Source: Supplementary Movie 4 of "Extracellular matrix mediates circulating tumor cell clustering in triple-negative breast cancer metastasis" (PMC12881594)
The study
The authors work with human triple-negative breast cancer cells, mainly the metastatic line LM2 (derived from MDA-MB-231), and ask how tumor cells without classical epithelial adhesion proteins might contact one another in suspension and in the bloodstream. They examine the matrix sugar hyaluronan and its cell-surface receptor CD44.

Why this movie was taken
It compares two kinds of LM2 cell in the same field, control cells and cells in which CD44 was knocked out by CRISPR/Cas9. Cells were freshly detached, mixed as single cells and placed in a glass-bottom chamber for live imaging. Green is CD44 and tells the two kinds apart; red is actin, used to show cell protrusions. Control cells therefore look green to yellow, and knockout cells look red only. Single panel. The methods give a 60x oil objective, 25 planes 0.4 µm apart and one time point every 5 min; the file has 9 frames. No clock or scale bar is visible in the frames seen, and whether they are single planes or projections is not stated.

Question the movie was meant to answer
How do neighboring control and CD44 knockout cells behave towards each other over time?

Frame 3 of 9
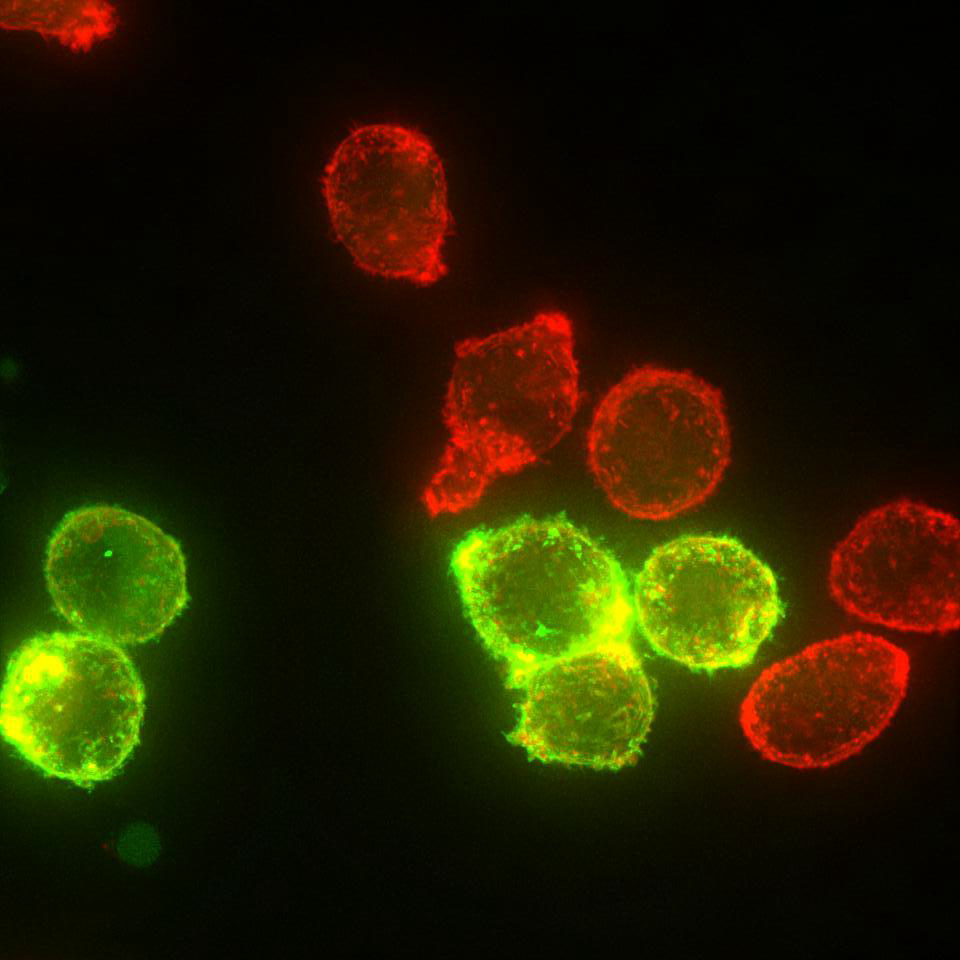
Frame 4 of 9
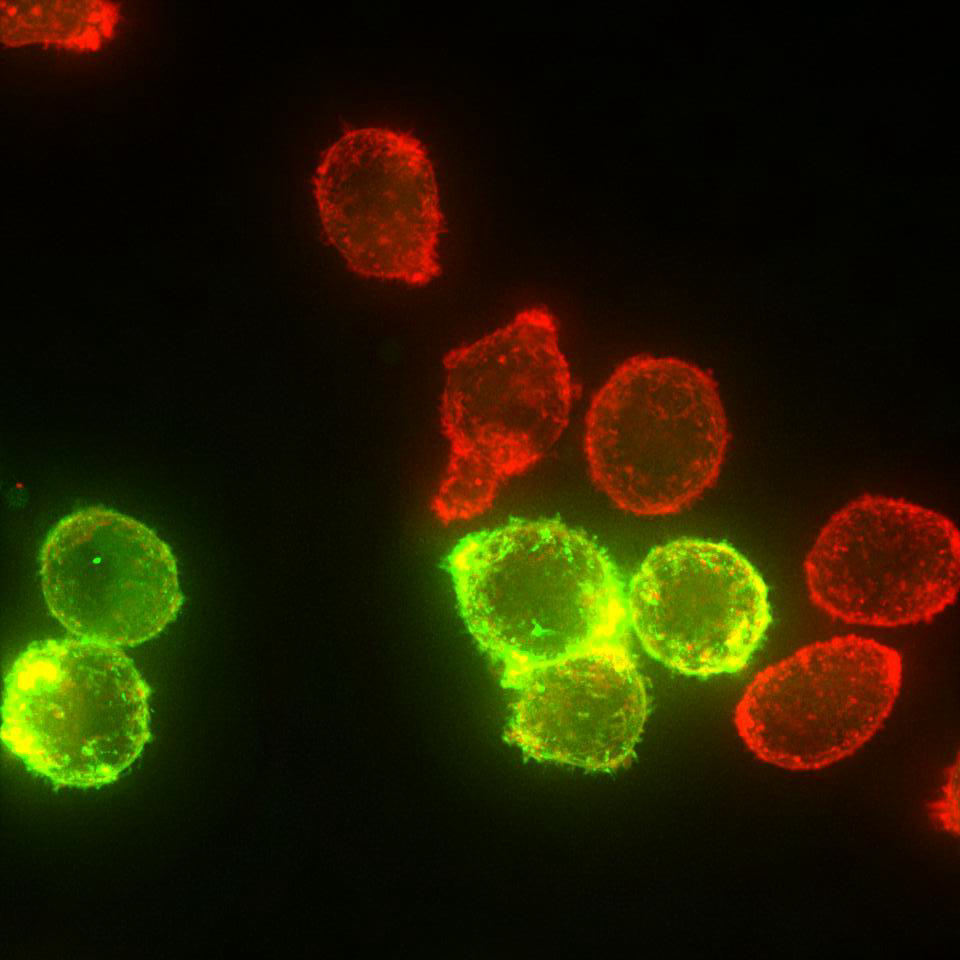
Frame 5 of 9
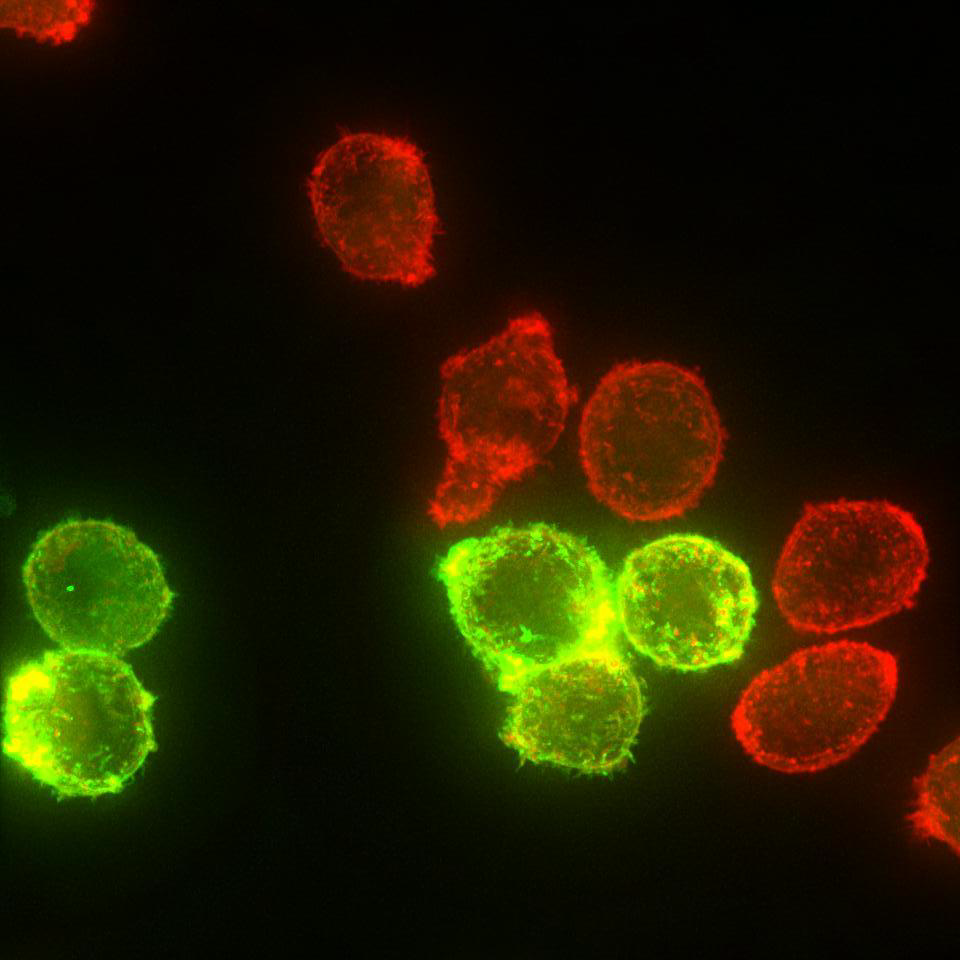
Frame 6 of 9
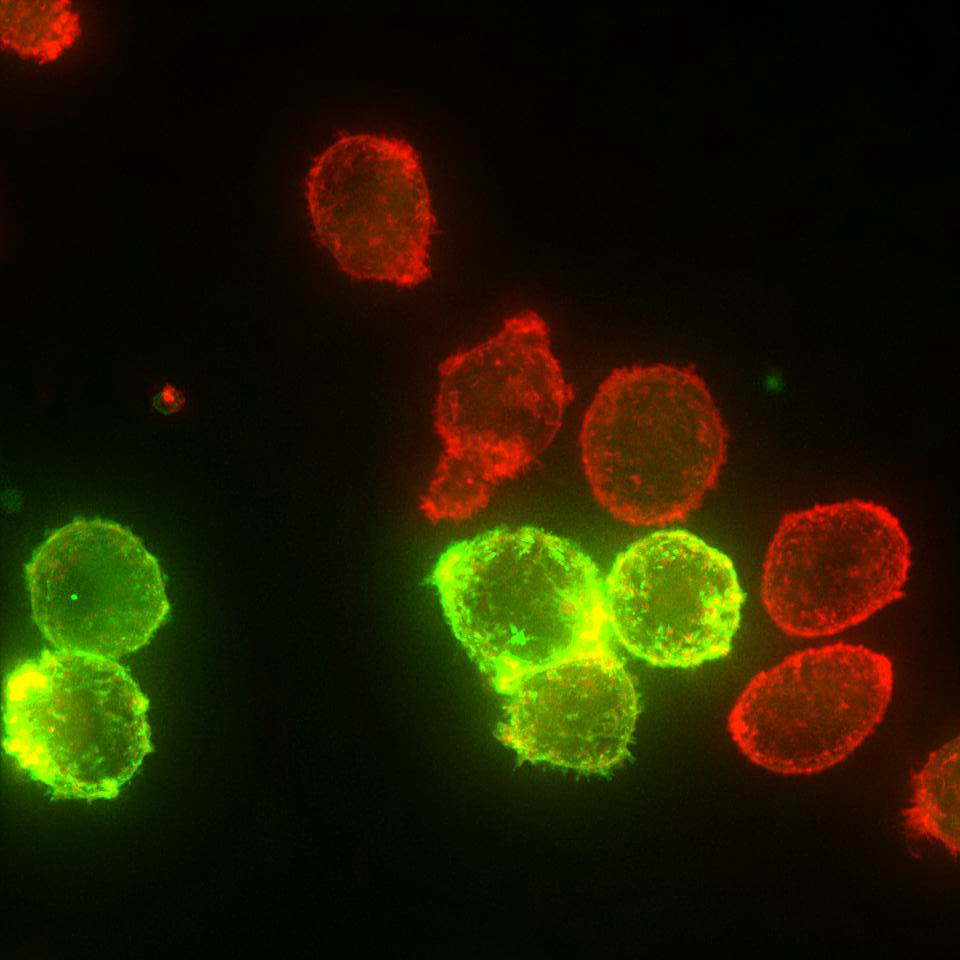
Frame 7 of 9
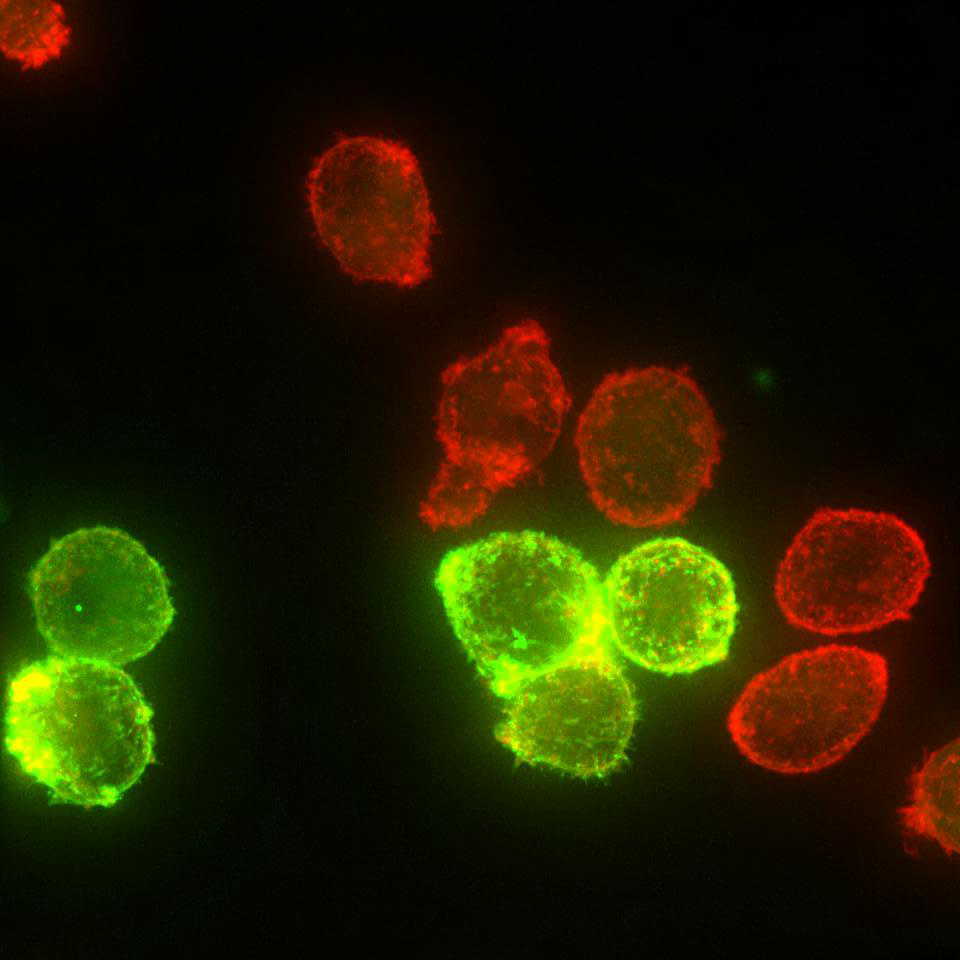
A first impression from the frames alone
The upper cell swivels on its control partner, then stops as the contact widens. Seen: after the rims meet, the upper cell turns (internal bright spot and surface pattern move together), fastest around frames 4-5, then less each interval, while the contact persists and lengthens. Inference: many weak CD44-hyaluronan bonds may form a swivel that locks as links or actin coupling increase. Nearly all cells also drift less later, so fading fluid motion is a real alternative.

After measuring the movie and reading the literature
A settling cancer cell turns briefly, then stops
One round breast cancer cell really does turn against its neighbor and then stay put, but it was already turning before they touched, paused and restarted once, and one of two loose cells lacking the receptor CD44 also stopped turning without touching anyone in view, so the stop cannot be credited to hyaluronan bonds.

When round cells are dropped into a chamber they drift, roll and settle. The question is whether the upper cell of one control pair instead swivels on young hyaluronan contacts that later lock. No treatment was applied to this pair, so that cause is untested; what can be judged is the motion.

The turning is real. I fitted outlines and estimated rigid rotation of surface texture, recovering synthetic turns within about 2 degrees. The upper cell turned about 15, 30, 5, 21, 7, 3, 6 and 4 degrees in successive intervals, the first two less certain; its partner turned 2-9.

The described course is only partly right. The rims are apart in frames 1 and 2 and touch at frame 3, so turning began before contact. It then nearly stopped and restarted between frames 4 and 5, rather than fading smoothly. The bright spot overstates that burst: 58 degrees around the centre against 10-12 for the rim. The cells draw closer, 142 to 130 pixels, but contact width could not be measured reliably.

The swivel-and-lock reading is not supported. Of two loose knockout cells, one slowed from 15 to about 2 degrees although it kept a dark gap to its red neighbor in 8 of 8 frames and clear space from the green cell below. One control cell in the other cluster shows the same pause and burst, then an outlying 10.7 degrees late. Fading fluid or stage motion with settling on glass is my preferred account, at about 60%; attachment to glass is inferred.

Several results cut against that account. The second loose knockout cell kept rocking through frame 9, as a brake by cell contact would predict. Two knockout cells that look fixed hardly turned after the first interval or two. Spin follows drift (Spearman 0.62-0.76), but both decline with time; with time removed this is only 0.23-0.52, and rim gap correlates as well. Rolling without slip is compatible with all six intervals after contact, yet only one distinguishes it from a pair turning rigidly.

None of three other movies showed a clear repeat, though they are weak tests. The paper reports approach and contact expansion, plots distance and crops this pair out of Fig. 3g; I found no spin in it. Rotation tracking of rolling cells (PMC5349612) and CD44-hyaluronan rolling of leukocytes (PMC4330908) are known. Spin should be tracked in many pairs, with and without hyaluronidase, on non-adhesive glass.

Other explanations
1. Cell-cell adhesion brakes the turning as contact grows: about 28%. FOR: low turning in 4 of 4 intervals after frame 5; spin tracks rim gap as well as drift (Spearman 0.67); the uncontacted KOr keeps rocking. AGAINST: a 21 deg burst after contact; KOtop stops with no contact seen; distance keeps falling after turning is low. CD44-hyaluronan as the bond is untested.
2. Active cortical motion: about 5%. FOR: outline changes slightly. AGAINST: texture and rim move broadly together, and other cells move in the same intervals.
3. Imaging artefact (z shift, bleaching, splicing): about 7%. FOR: red mean falls 37 to 29; a z shift could swap texture, above all in 1-2 and 2-3, where a fixed cell also gave a false-looking 28.6 deg. AGAINST: no repeated frames; fixed cells read about 1 deg later.

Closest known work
Nearest opened: PMC5349612 (passages), rotation tracking of rolling HL-60 cells on P-selectin to read adhesion from angular velocity. Same: spin from internal markers as a readout of adhesion. Different: imposed flow and coated surface, not a cell pair. What is left as new is only one uncontrolled example in a tumor cell pair.
PMC12881594 (source, passages): approach and contact expansion, no spin found.
PMC4330908 (passages): review; CD44-hyaluronan rolling and firm adhesion of leukocytes under flow.
PMC4891134, PMC5762343 (not opened; abstracts): free-floating breast tumor cells drift and are tethered for imaging.
PMC11926218 (not opened): sliding mode of LYVE-1 on hyaluronan; a lead only.

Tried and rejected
Watershed merged touching cells. A first rotation script returned nothing. Spot angle alone overstates rotation. Contact width by valley and by neck was unstable. Movie 1 fits failed. Raw spin-drift correlation was set aside as evidence after removing time.

